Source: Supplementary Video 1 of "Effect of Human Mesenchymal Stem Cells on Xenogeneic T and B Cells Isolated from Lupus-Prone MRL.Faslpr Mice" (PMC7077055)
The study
The authors culture human bone marrow-derived mesenchymal stem cells (hMSCs) with T and B cells from the spleens of lupus-prone MRL.Fas lpr mice, and test whether and how the human cells act on the mouse cells.

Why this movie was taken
To follow B cell movement at the single-cell level when hMSCs pretreated with IFN-γ (IFN-hMSCs) have, or have not, been depleted of the chemokine CXCL10. Two panels side by side: (a) IFN-hMSCs with negative-control siRNA; (b) IFN-hMSCs with CXCL10 siRNA. In each, IFN-hMSCs (adherent) were seeded in the left chamber and mouse B cells (suspension cells) in the right chamber of a culture-insert dish; the insert was removed after 3 h of preincubation, leaving a gap. Greyscale images, no fluorescent marker described; 10x objective, 37°C, 5% CO2. One image every 2 min for 12 h; no clock printed. The yellow scale bar's label is hard to read (probably 100 µm). The file repeats frames (1095, about 361 distinct).

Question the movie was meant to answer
How do mouse B cells move relative to the IFN-hMSCs over time, and does it differ between the two siRNA conditions?

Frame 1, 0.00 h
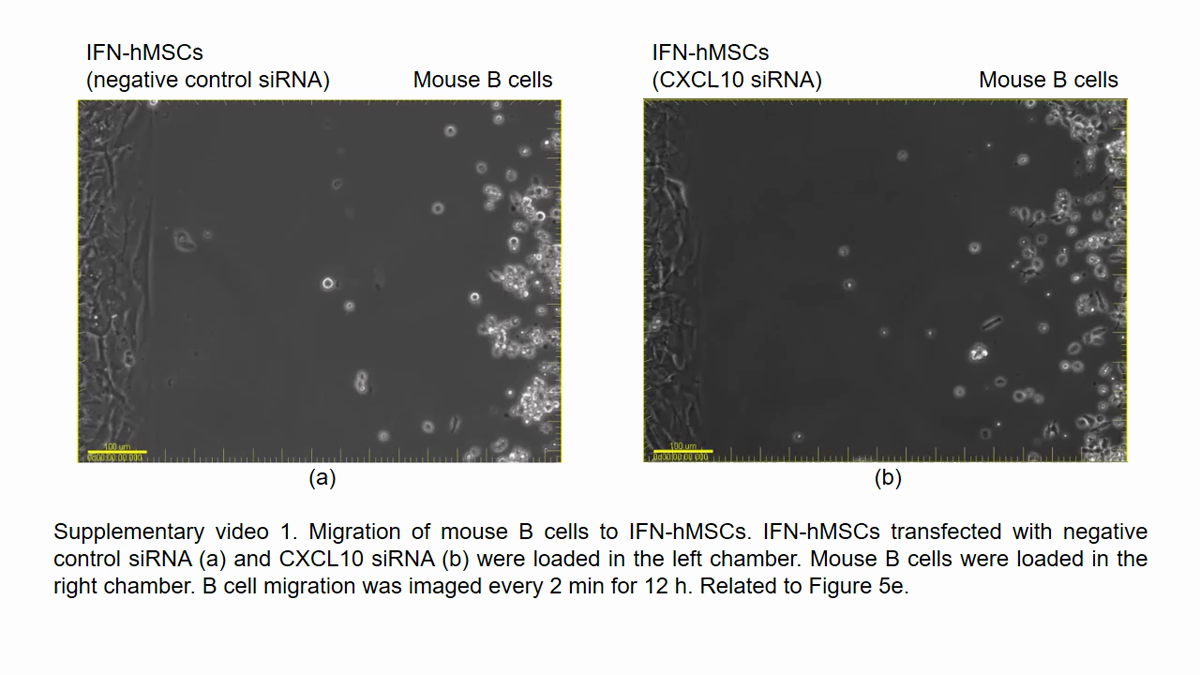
Two cell populations face each other across a cell-poor gap, roughly half a millimetre wide. The human MSCs are adherent stromal cells, spread and elongated in a dense layer that ends along the former insert wall. The mouse B cells are small, round and phase-bright, many gathered in clumps on the opposite side. They may be adhering to one another, as activated B cells often do, or may simply have settled together. A few thin, dark-bodied elongated cells lie among them, more in the CXCL10 siRNA culture; they could be spread B cells or other adherent cells carried over from the spleen.

In other systems, IFN-γ acts through STAT1 to induce CXCL10, which attracts cells bearing the receptor CXCR3. Human blood B cells carry CXCR3, and even low levels allow them to migrate to CXCL10 [PMC1257429]; whether these mouse B cells do is not shown here. Secreted CXCL10 could diffuse across the gap and bias B cell crawling toward the MSCs, provided the human chemokine engages the mouse receptor. CXCL10 siRNA should lower that supply while leaving other IFN-γ-induced factors largely in place, so the two panels test how much attraction depends on CXCL10.

Both cultures start with the populations still separated. The few B cells already in each gap were probably scattered when the insert was lifted, so they are a baseline rather than evidence of migration. B cells in the CXCL10 siRNA culture already look somewhat more dispersed, so net displacement will be more informative than final position. A single frame cannot show motility or a chemokine gradient.

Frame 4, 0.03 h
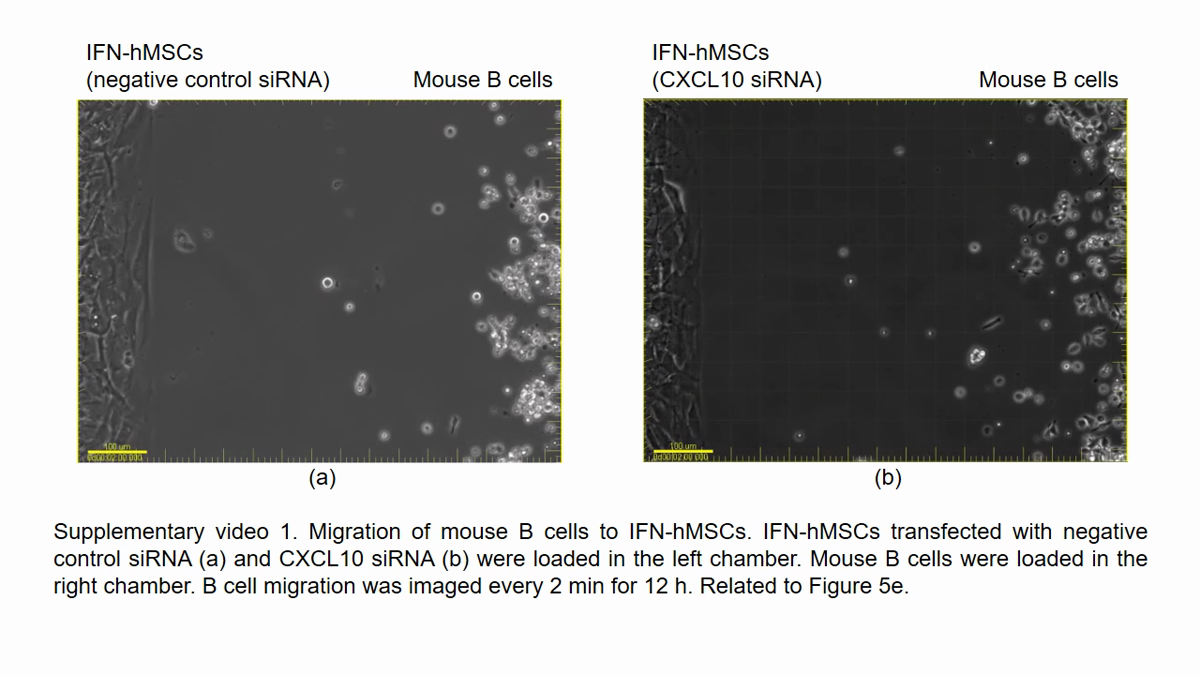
The B cells are repositioning slightly, with no shared movement toward the MSCs in either culture. In the control culture, cells at the edges of the clumps shift against their neighbours, while most isolated cells in the gap stay almost in place. In the CXCL10 siRNA culture, a few isolated cells move by roughly a cell diameter or less: one slightly toward the MSCs, another mostly parallel to their border.

Such steps over 2 min fit the few micrometres per minute known for crawling lymphocytes, but loosely attached cells could also move this far by convection or settling. The varied directions argue against one uniform flow carrying them all. The MSC layers keep their shape and border, as expected for slower stromal cells. The darker look of the siRNA culture is an illumination or contrast change, not a cell response. One step per cell cannot reveal directional bias, so CXCL10's effect remains untested.

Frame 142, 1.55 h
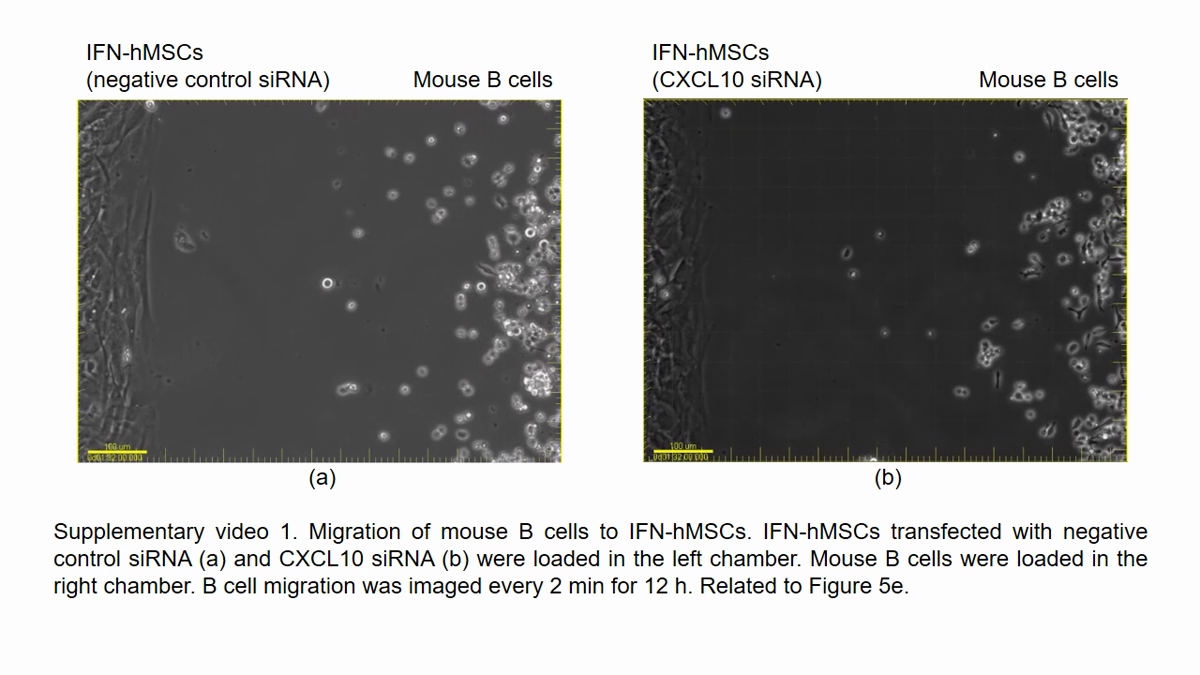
B cells in the control culture are leaving their clumps and spreading singly or in pairs into the gap. Most of the leading cells end roughly 100-150 µm from the clump edges toward the MSCs, mainly in the upper half, and none reaches the MSC border. The foremost covers about 200 µm toward them within the last hour, 3-4 µm/min. Gradual spread from cell to cell, while a few cells in mid-gap hardly move, fits active crawling better than bulk flow; the stationary cells may be dead, firmly stuck or unresponsive.

B cells facing the CXCL10-depleted MSCs also crawl, but without approaching. One that starts in open space near the stroma travels about 350 µm parallel to the border while moving about 140 µm farther from the MSCs, as fast as any control cell. Others change shape and neighbours, and some regroup into small clusters, but their front advances little.

This difference is what CXCL10 guidance would predict, but it is not proof. Random crawling out of a crowd also carries cells into open space, and the siRNA culture has only a few mobile cells in its gap to compare. Sustained advance by cells already in open space would be stronger evidence.

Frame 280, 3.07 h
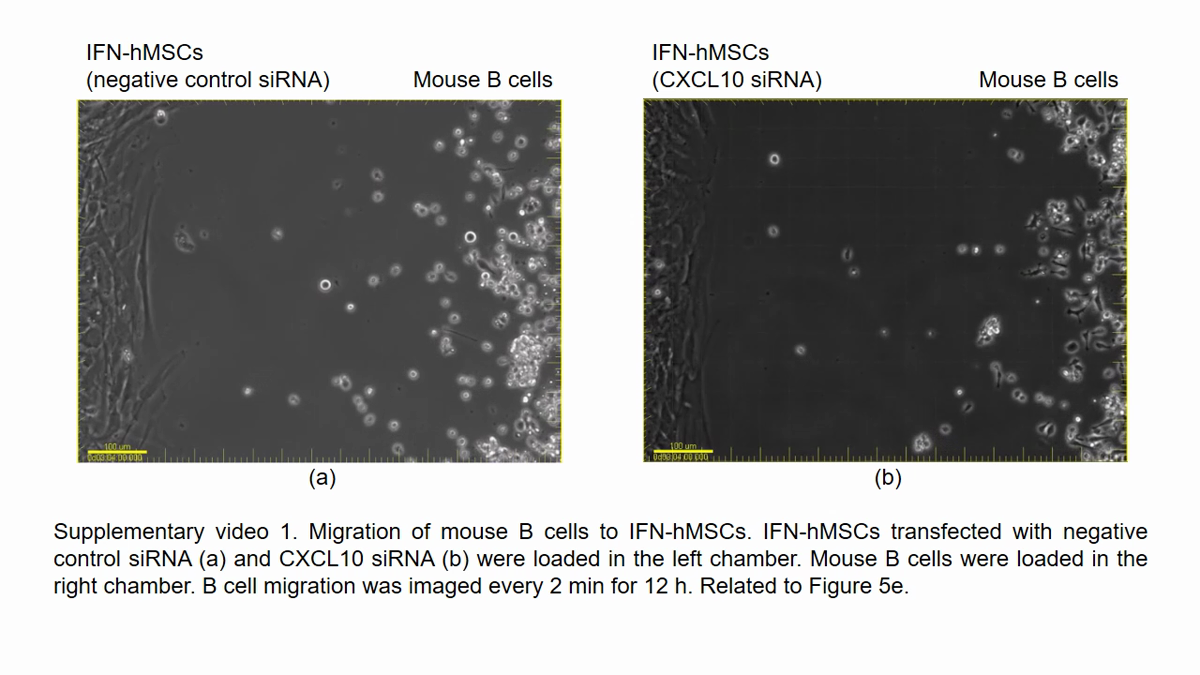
B cells in the control culture keep dispersing, and some already in open space advance further. The leading cell, now in the lower gap, covers roughly 50 µm toward the MSCs in each of the last two quarter-hours and is still about 150 µm short of their border, with no sign of stopping. That speed fits crawling, and its continued advance fits chemotaxis better than simple escape from crowding. Guidance is not uniform: another leader advances, then travels about 100 µm parallel to the border, while the bright rounded mid-gap cell stays put. Behind them, B cells gather into a large compact clump, so aggregation competes with dispersal.

The B cell front facing CXCL10-depleted MSCs hardly advances. Its new gap cells are not deserters from that front: two appear at opposite edges of the field, and a third, initially beside the MSCs, moves away from them. One of the two, a round bright cell, enters near the upper stroma and drifts down beside it. These cells are mobile but show no shared attraction.

Control MSCs extend thin processes into the lower gap from about 2 h, probably the start of slow spreading into free space.

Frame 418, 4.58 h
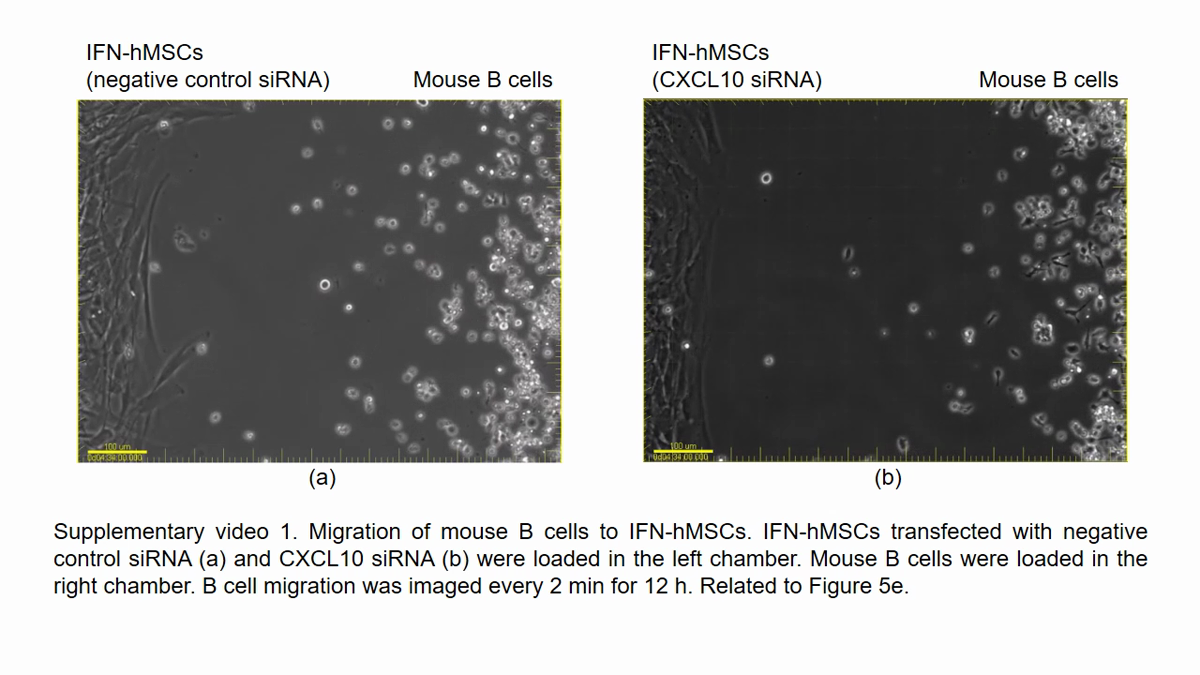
B cells in the control culture now cross the gap and make contact with the MSCs, sometimes only briefly. The cell that led at 3 h reaches the base of an MSC process at about 3.5 h, rests there for nearly half an hour, then crawls back into the gap. Another isolated cell advances about 200 µm in 1.5 h, a little over 2 µm/min, to the stromal border, and a third reaches the tip of an MSC process as the interval ends. Repeated advance through open space favours guidance over escape from crowding alone, and the unmoving mid-gap cells argue against bulk flow. Behind the leaders, more single B cells enter the gap, while others join and leave small clusters.

In the CXCL10 siRNA culture, few cells leave the main B cell population. One gap cell travels about 200 µm almost parallel to the MSC border, so it is motile without net approach. Yet another reaches the border at about 3.8 h, moves onto the MSC layer and stays there for the rest of the interval. Residual CXCL10, another attractant or a random path could explain its arrival, and its stay shows that attachment does not need normal CXCL10 supply.

Control MSCs extend longer processes into the gap, shortening the distance B cells must cover.

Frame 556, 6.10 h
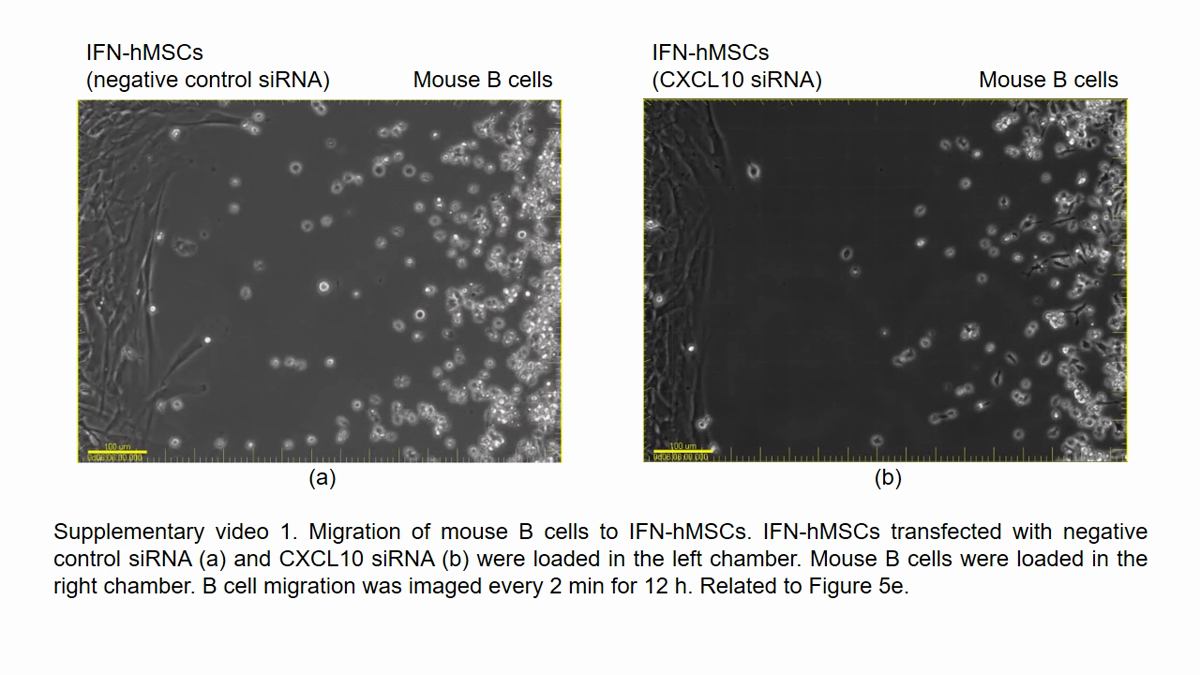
B cells in the control culture are now arriving in growing numbers rather than as a few leaders, and some are held once they touch the MSCs. One apparently continuous track runs about 150 µm toward the stroma in 45 min (3-4 µm/min), then stalls short of the border, while other cells run parallel to the border or back. A B cell stays at the tip of the lower MSC process throughout, another stays at the stromal edge above it for most of the interval, and two or three gather at the growing upper process. Adhesion probably retains them; in other work IFN-γ raises ICAM-1 on bone marrow MSCs [PMC7723491], and ICAM-1 binds lymphocyte LFA-1. The packed B cell side thickens rather than thins, so cells may be entering from outside the field.

The B cells facing CXCL10-depleted MSCs do advance modestly, by less than 100 µm, and a cell from the gap reaches the MSC edge and shifts along it. The B cell that settled on the stroma earlier stays there throughout. Depletion thus seems to reduce arrival without abolishing motility, contact or retention. Denser B cells in the control could still contribute to the difference.

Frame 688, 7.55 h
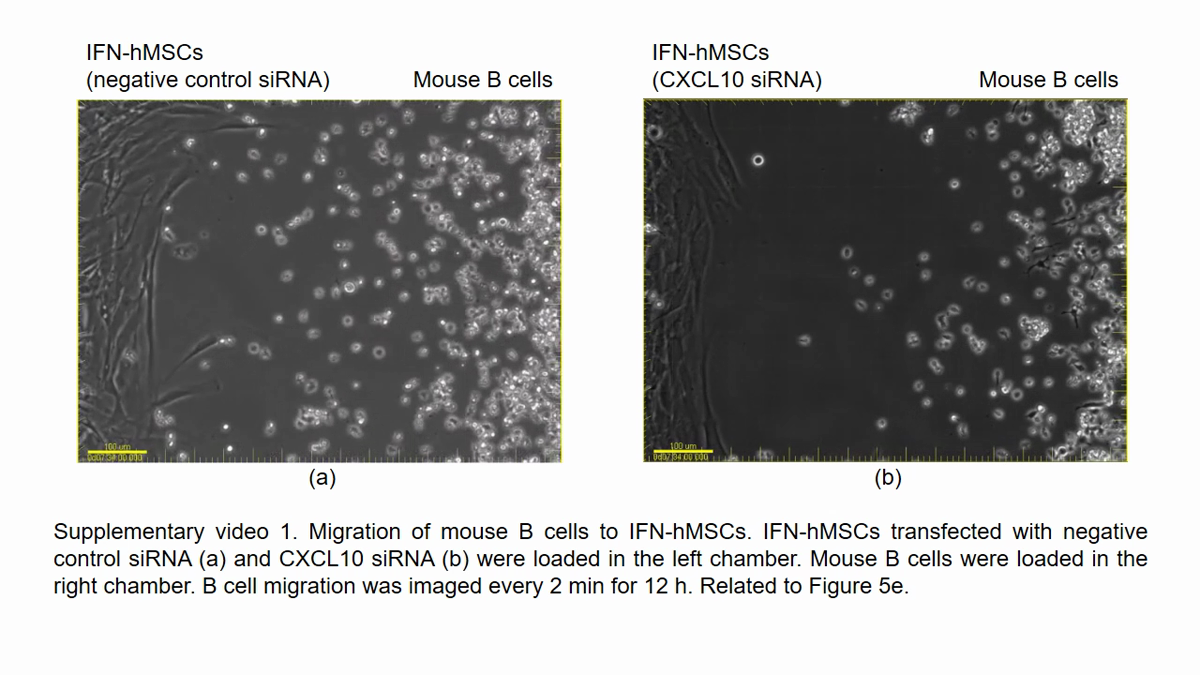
B cells in the control culture are now filling the gap as a population. Singles, pairs and short chains occupy its middle, while the packed cells behind do not thin out, so more are probably entering from outside the field; 1.5 h is too short for division to explain this. Yet most stop roughly 150-200 µm short of the MSC border, with only scattered singles and small groups closer. The advance could reflect CXCL10 guidance, crowding pressure or both.

One B cell still sits at the lower MSC process tip, consistent with adhesion, and the processes keep extending. The long-immobile bright mid-gap cell shifts about 45 µm away from the MSCs late on, as neighbours crowd it; it may have been nudged loose.

Opposite CXCL10-depleted MSCs, more B cells enter the lower gap but their front barely advances. The B cell that had sat on the stroma since about 3.9 h is gone from its place by about 7.2 h, and a cell probably the same one crawls back into the gap, more than 100 µm from the border. The cell at the lower MSC edge is no longer there either. Contact with these MSCs can therefore last about 3 h, yet remains reversible.

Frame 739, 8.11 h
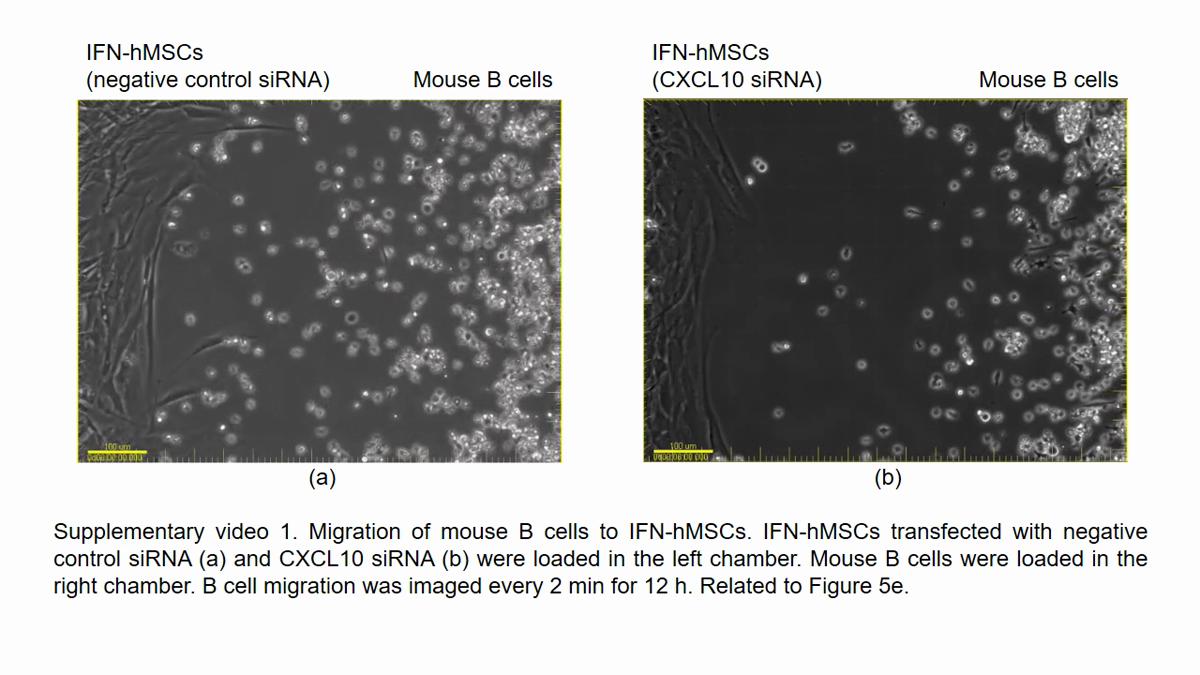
B cells in the control culture are pushing past the zone where most had stalled. Over about half an hour, the loose front advances roughly 40-100 µm, leaving several singles and pairs within about 50-150 µm of the MSC border. The halt noted earlier was therefore a pause or a lag, not a fixed limit. B cells gather around the lower MSC process and remain at the tip of the upper one, consistent with adhesion. The bright mid-gap cell drifts about 30 µm back toward the MSCs amid a cluster, reversing its earlier shift; neighbours probably carry it.

B cells facing CXCL10-depleted MSCs also approach, but in smaller numbers. One small bright cell apparently travels over 100 µm and joins a nearly stationary round cell beside the upper MSC border, while a few others enter the lower gap ahead of the main population. Residual CXCL10, other attractants or random crawling could drive this, so depletion looks more like reduced recruitment than lost motility.

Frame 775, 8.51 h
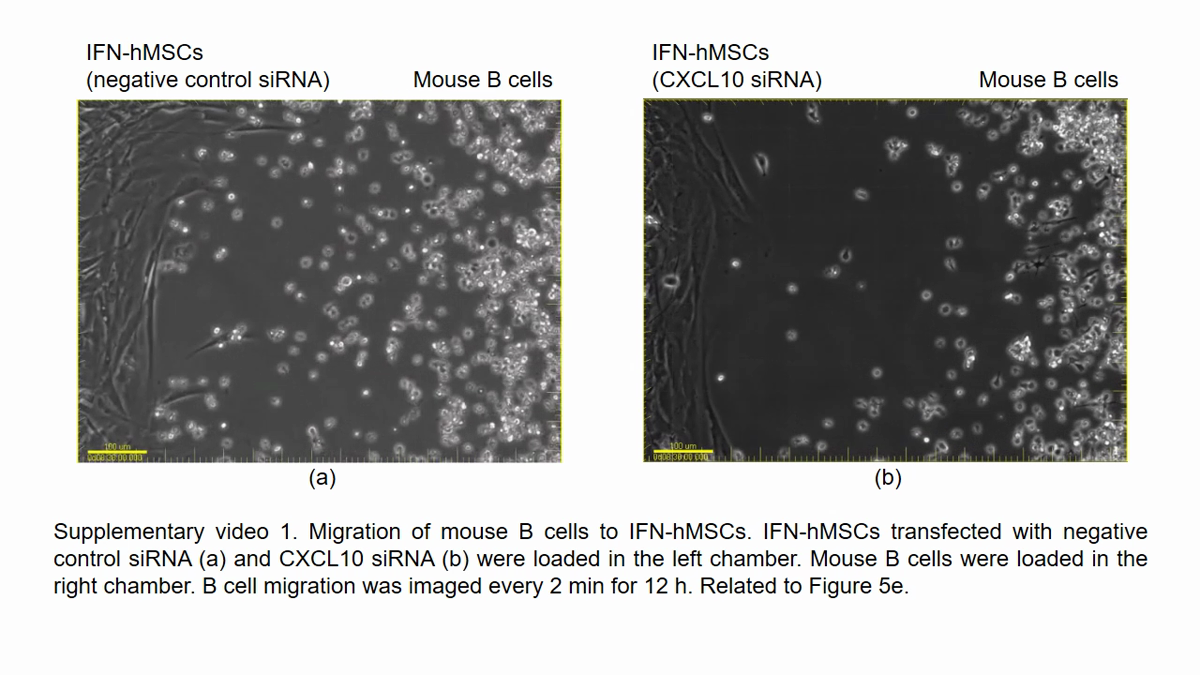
B cells in the control culture are now collecting close to the MSCs, while the loose population behind them mostly reshuffles. Singles and pairs lie along the upper stromal border and near the lower process, and several phase-bright cells remain bunched at the tip of the process above it through the whole 24 min, strengthening the case for adhesive capture. Mid-gap clusters form and break up within minutes, so their contacts are looser. The bright mid-gap cell drifts only slightly away from the MSCs as neighbours come and go, suggesting it is inert.

Opposite CXCL10-depleted MSCs, two gap cells apparently advance about 100 µm, one nearly reaching the stromal border. That is roughly 4 µm/min or more if their identities are right, so the cells that do cross are not obviously slower. Fewer enter, however, and the main front hardly advances.

One of these MSCs rounds up inside the layer: a spread, elongated stromal cell turns bright, draws in its ends within about 20 min and becomes a ring larger than a B cell, with a thin fibre left behind. It is probably entering mitosis, although detachment or death could begin in the same way.

